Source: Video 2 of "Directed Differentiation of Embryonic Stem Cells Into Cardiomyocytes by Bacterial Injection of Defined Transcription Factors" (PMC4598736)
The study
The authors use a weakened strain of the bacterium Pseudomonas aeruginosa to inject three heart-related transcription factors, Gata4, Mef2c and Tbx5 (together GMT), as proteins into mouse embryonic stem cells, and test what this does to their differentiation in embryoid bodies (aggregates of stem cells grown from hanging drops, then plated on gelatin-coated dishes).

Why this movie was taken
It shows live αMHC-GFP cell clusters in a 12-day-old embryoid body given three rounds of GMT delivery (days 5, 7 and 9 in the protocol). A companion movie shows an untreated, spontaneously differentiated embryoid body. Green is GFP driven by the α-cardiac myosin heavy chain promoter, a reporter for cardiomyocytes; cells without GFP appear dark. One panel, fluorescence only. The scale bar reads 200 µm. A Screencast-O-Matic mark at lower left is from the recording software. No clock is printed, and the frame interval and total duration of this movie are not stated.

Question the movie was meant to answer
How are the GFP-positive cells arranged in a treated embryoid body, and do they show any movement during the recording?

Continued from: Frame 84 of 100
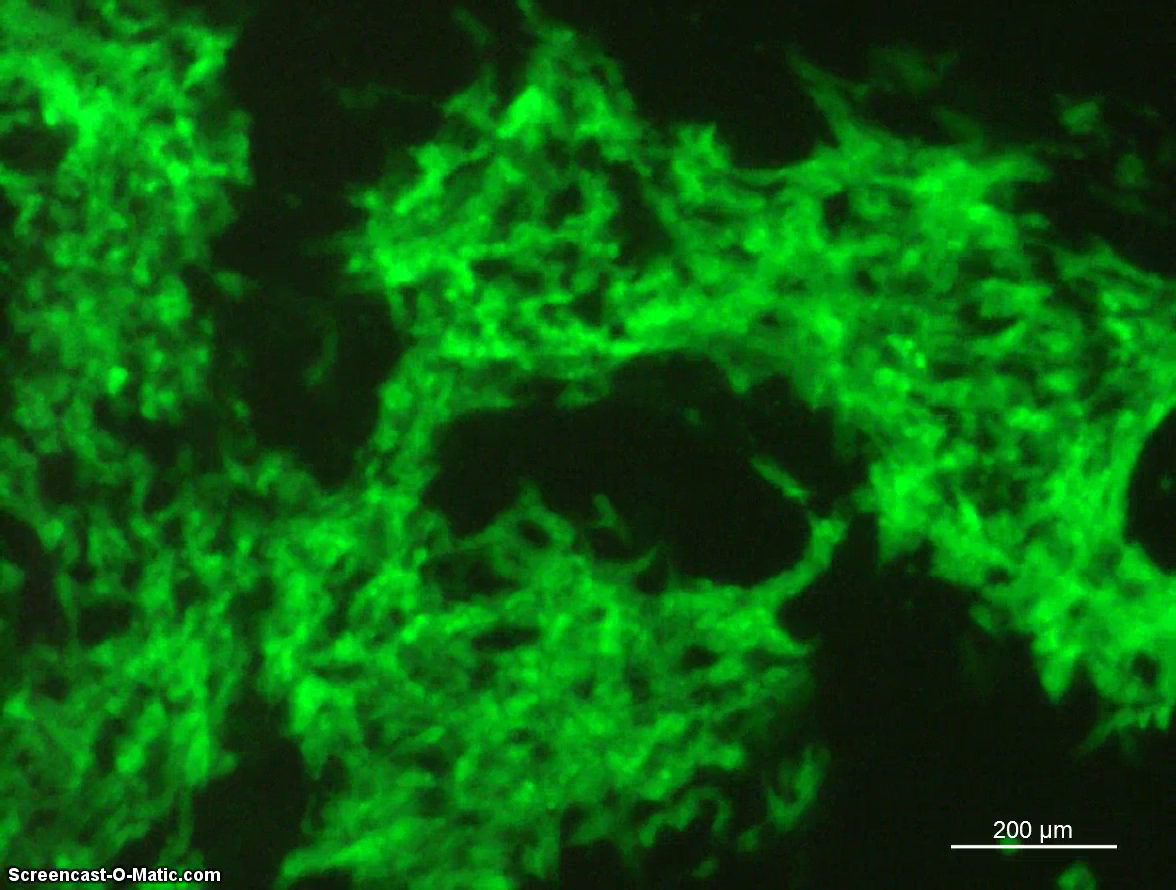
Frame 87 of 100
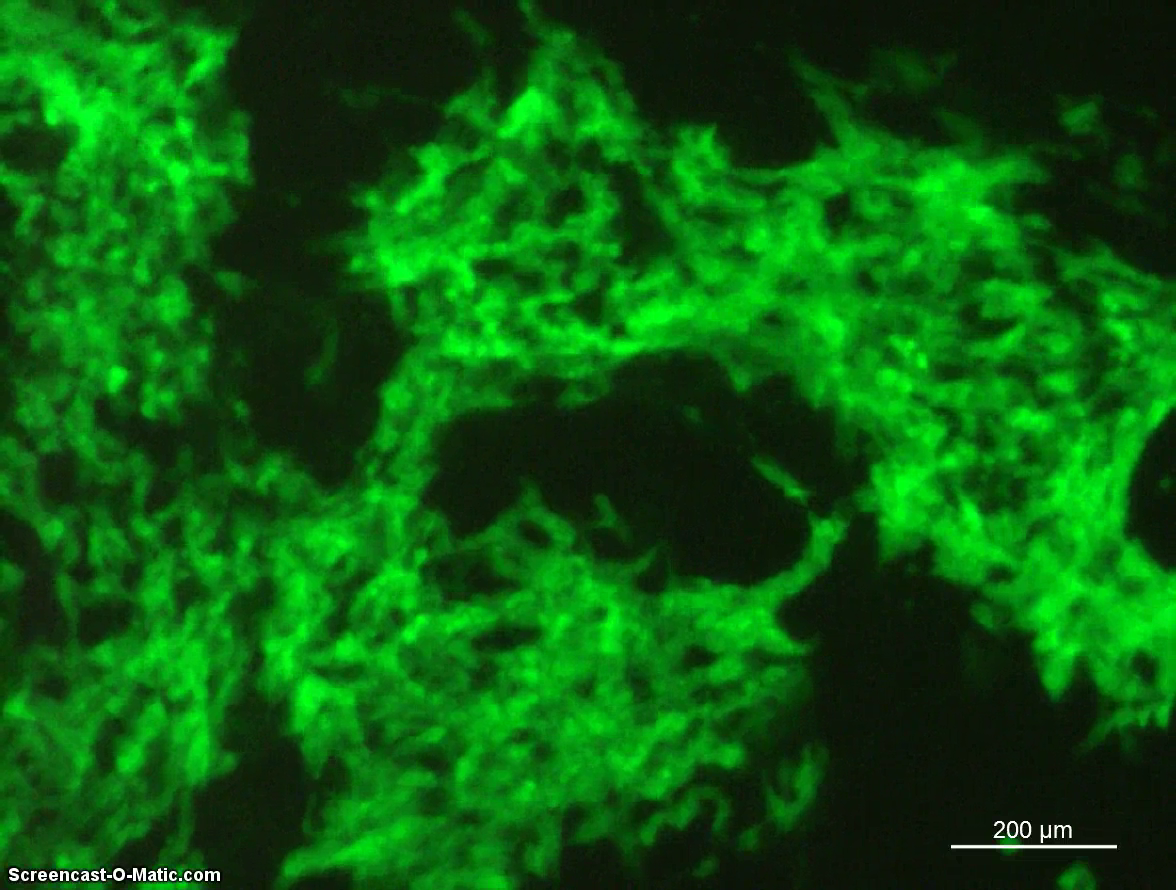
The cardiomyocyte network contracts for the sixth time, strongly at frame 86, and is already relaxing at frame 87. At frame 86 the far sheet and the sheet above the central gap are displaced by about 3 to 4 µm, the upper sheet's margin is drawn in by more than 4 µm, and the bottom sheet and the one beside the central gap have moved about 2 µm. One frame later the far sheet is within about half a micrometre of rest, while the sheet beside the central gap is still displaced by about 1.5 to 2 µm.

Relaxation thus sweeps through the tissue in the same order as contraction. The column and the slender cell in the gap move less than 1 µm, probably because they sit between opposing pulls or are held by the dish. Since αMHC-GFP reports neither force nor calcium, the shortening itself is the evidence that these cells have working sarcomeres.

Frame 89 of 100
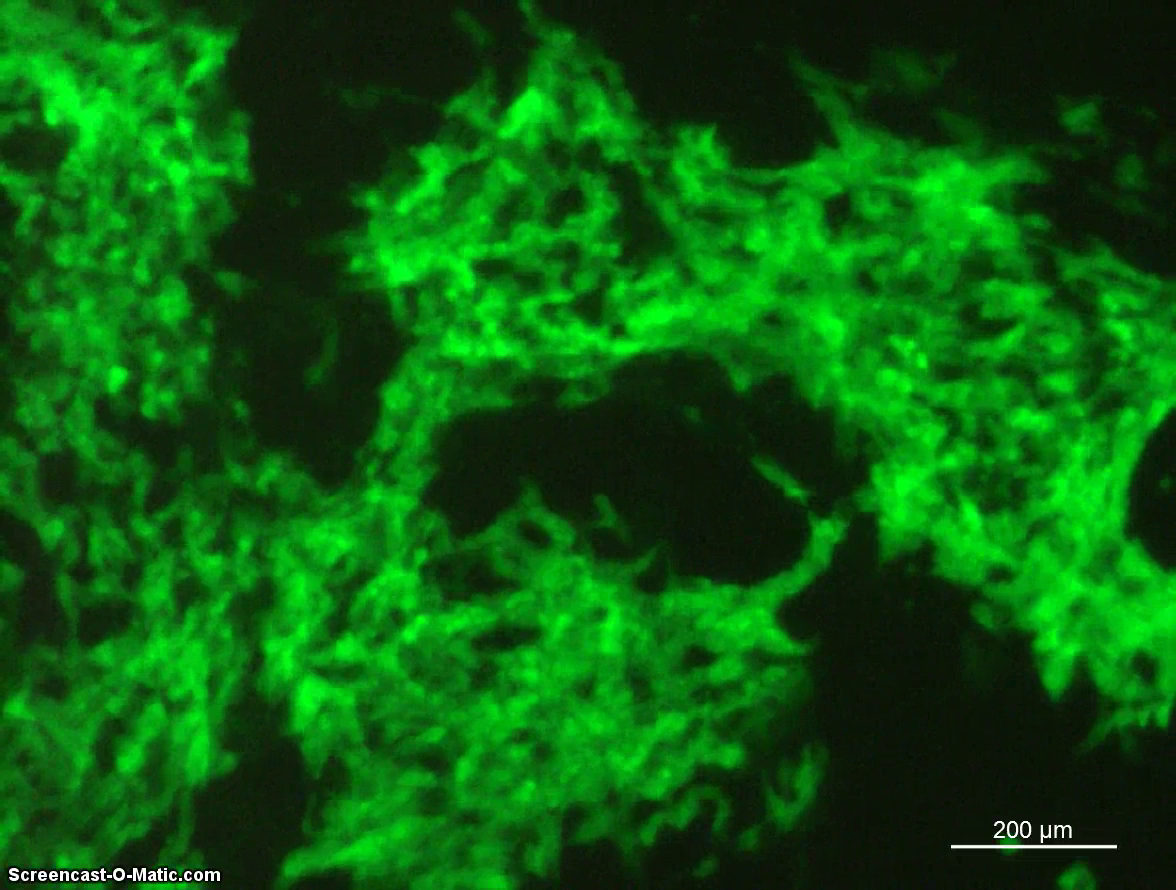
The sheet beside the central gap is still partly contracted from frame 87 to frame 89, after the far sheet has relaxed. Its cells remain about 1.5 to 2 µm from their resting positions, and the smooth margin and lower part about 4 to 5 µm, while the far sheet lies within 0.6 µm of rest. Late recovery here fits the later contraction of this sheet in earlier beats.

No further movement appears within these three frames, probably because they show one camera image held by the recording. They locate the network partway through relaxation of the sixth beat but cannot give the speed of recoil.

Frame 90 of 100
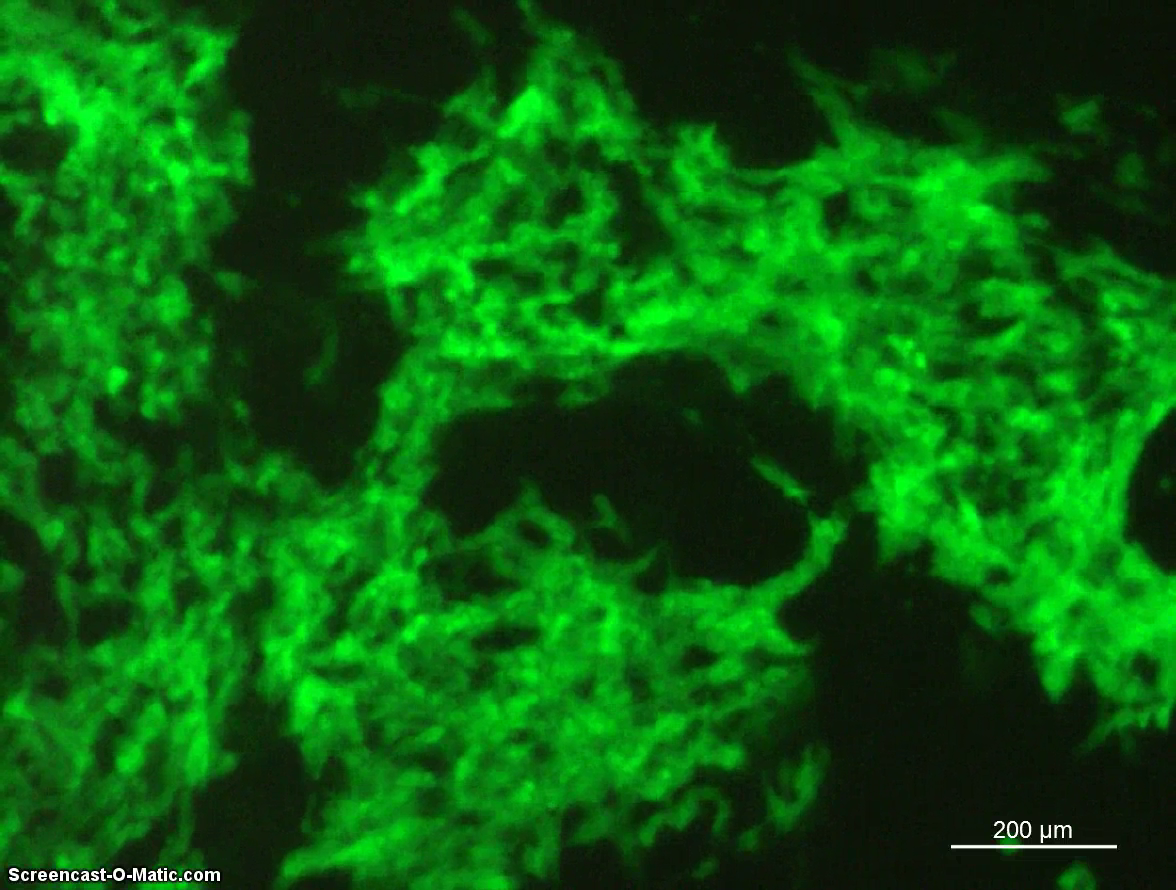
The αMHC-GFP network completes the relaxation of its sixth beat between frame 89 and frame 90. The sheet beside the central gap moves back by about 1.5 to 2 µm, more along its smooth margin and lower part, and every sheet now lies within about 0.2 µm of its resting place. The tip of the curved strand returns as well, so the pull on the faint bridge is released.

This recoil is passive. As cross-bridges let go, the stretch stored in neighbouring cells and in attachments to the dish restores the tissue's length. Its recovery to the same place after each contraction shows that the beats leave the sheets intact and anchored.

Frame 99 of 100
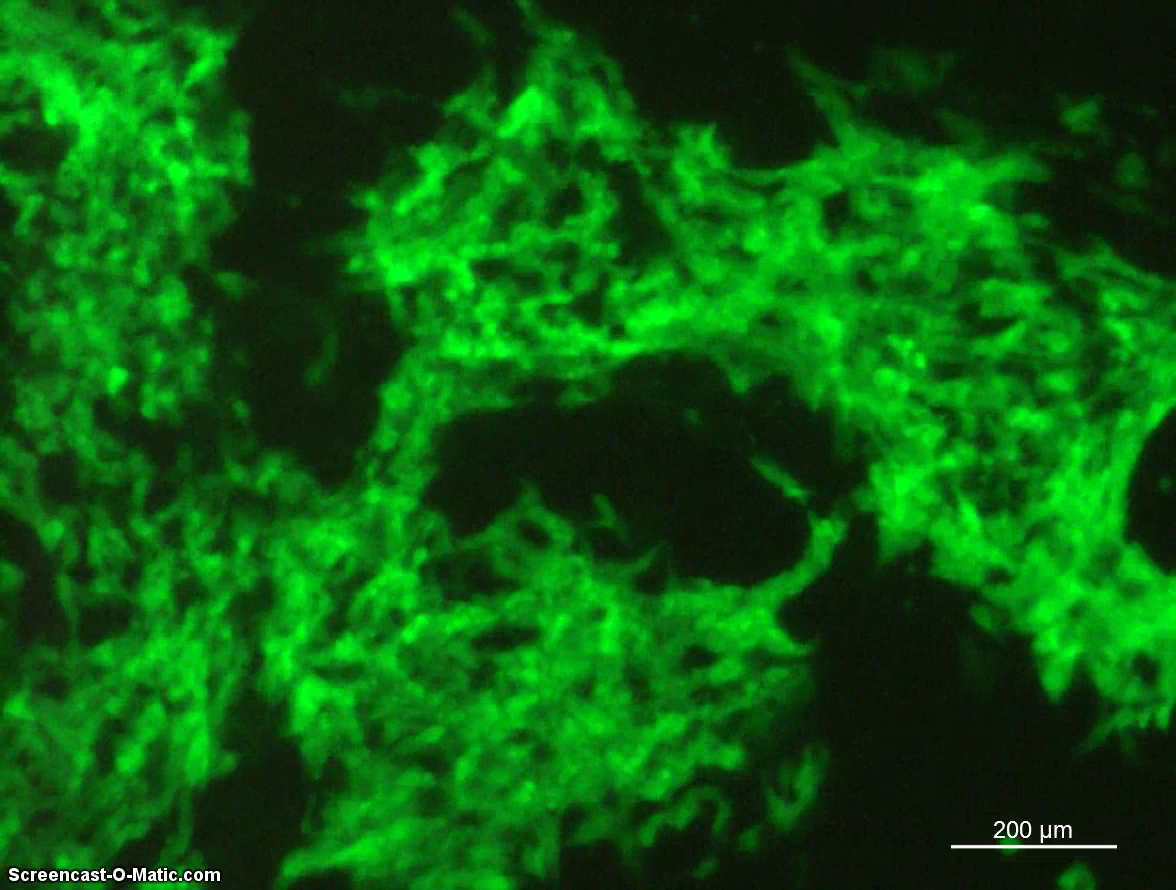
The αMHC-GFP network rests from frame 90 to frame 99, the relaxed phase after its sixth beat. All the sheets stay within about 0.2 µm of their resting positions, the very bright cells keep their spacing, and the curved strand and slender cell are not pulled. The length of this pause is similar to those before, so the rhythm shows no sign of slowing.

The movie so far shows cells that have switched on a cardiac gene, joined into linked sheets and beat together, with six contractions that spread through the field. Reporter expression is therefore accompanied by working sarcomeres and by coordination that is probably electrical. Crediting GMT with the network's extent needs the untreated companion and counts from many embryoid bodies.

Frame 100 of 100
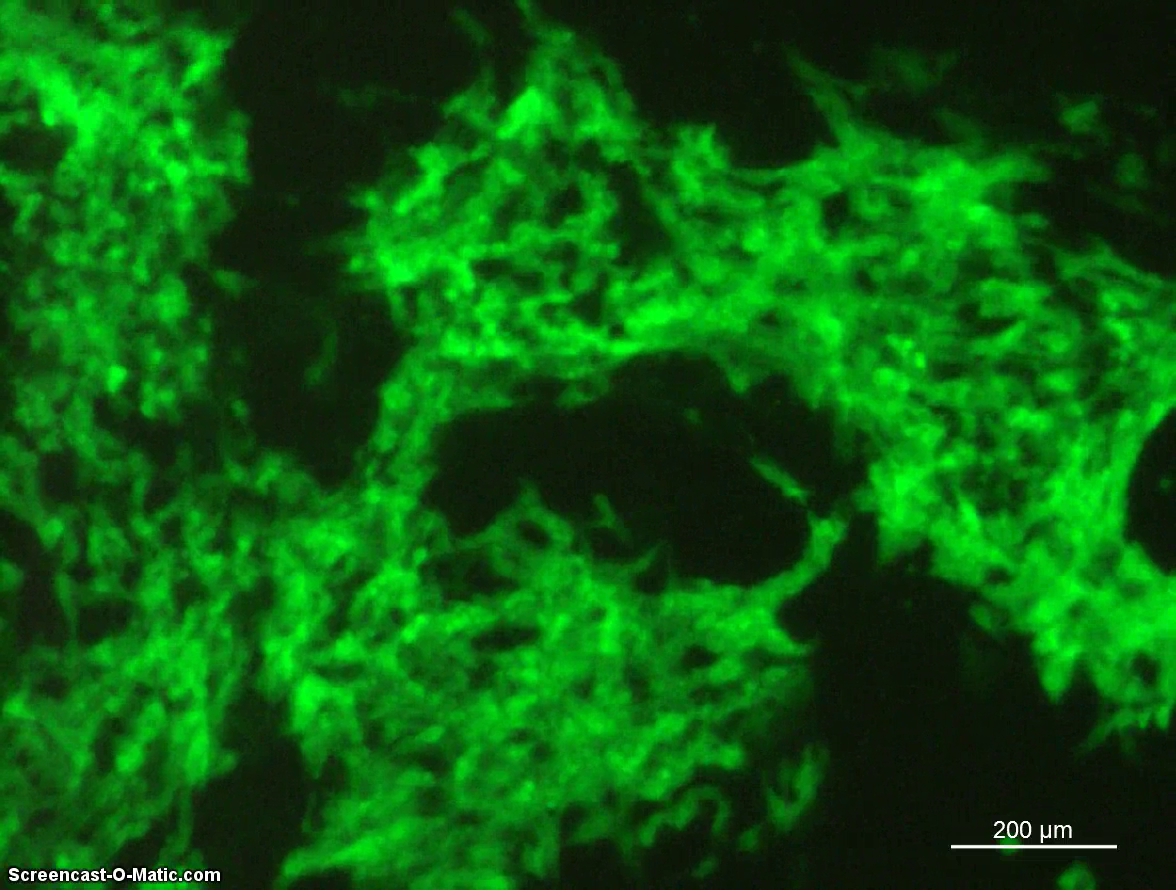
The seventh beat begins between frames 99 and 100, and the recording ends as it starts. In the sheet across the gap from the central network, the free edge is pulled back about 4 µm, the brightest small cell moves about 2 µm toward the interior, and the upper cells shift by about 6 µm. The sheets around the central gap have moved less than 1 µm, so the contraction is again caught first in the far sheet.

The start comes about 17 frames after the sixth, which keeps the rhythm to its earlier range. Seven contractions that first appear in the same sheet make a stable pacemaker region in or just beyond it the likeliest explanation. The treated embryoid body therefore contains a network of αMHC-GFP cardiomyocytes that beats spontaneously and in coordination, although GFP reports promoter activity and cannot itself show the calcium or voltage changes behind it.

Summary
By day 12 the treated embryoid body holds many cells that have switched on αMHC, a sarcomere motor gene. From frame 1 they form broad sheets of partly elongated cells, linked by columns and narrow strands around gaps without GFP signal. A bright-field recording of the same field shows that most of these gaps contain αMHC-negative cells. GMT proteins delivered up to day 9 have probably decayed, so the cells' own genes would now sustain the programme.

The network beats spontaneously. Six full contractions appear at frames 5–8, 19–25, 36–40, 50–58, 68–73 and 83–89, and a seventh starts at frame 100. Typical cells move 2 to 4 µm and some 6 to 9 µm, converging on the interior of each sheet, then return to the same place. The sheet across the gap moves first, and the sheet beside the central gap contracts and relaxes last. In working heart muscle, pacemaker-like cells excite neighbours through gap junctions and calcium then drives shortening. The order seen here fits that, but the movie shows only movement.

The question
The movie answers both parts. αMHC-GFP cells form a branching, linked network about 1.4 mm across, not isolated foci, and they show rhythmic, coordinated contraction. Beats begin every 14 to 18 frames, with nearly complete rest between them. Each camera image is held for two or three frames and the frame interval is not stated, so no beat rate or conduction speed can be given. In the untreated companion movie, GFP cells form small separate clusters covering about 4% of the field, against about half of it here. Two of those clusters twitch by 2 to 3 µm, not in step. One field of each cannot show how much of the difference is due to GMT; counts from many embryoid bodies would be needed.

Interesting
First, every beat appears first in the sheet across the gap, mostly in its upper part, so a pacemaker region probably lies there or just outside the field. Confidence is moderate, because in sheets of human stem cell-derived cardiomyocytes contraction does not always start where excitation does [PMC7511828]. Fast voltage or calcium imaging with a spectrally distinct dye would test it.

Second, the αMHC-negative tissue in the gaps also moves with each beat in the bright-field recording, about 1.5 µm against 2.5 µm in the GFP-positive areas. It is probably dragged, but it might also carry current between sheets or contain cardiomyocytes with weak reporter. Staining for α-actinin and connexin-43, with calcium imaging in the gaps, would separate these.

Third, during beats the tip of the curved strand is pulled 1 to 2.5 µm away from the neighbouring sheet, so the faint bridge between them is stretched. Mechanical loading is fairly clear; conduction across the bridge is only a guess. Cutting it with a laser while imaging both sides would show whether the delay between sheets changes.

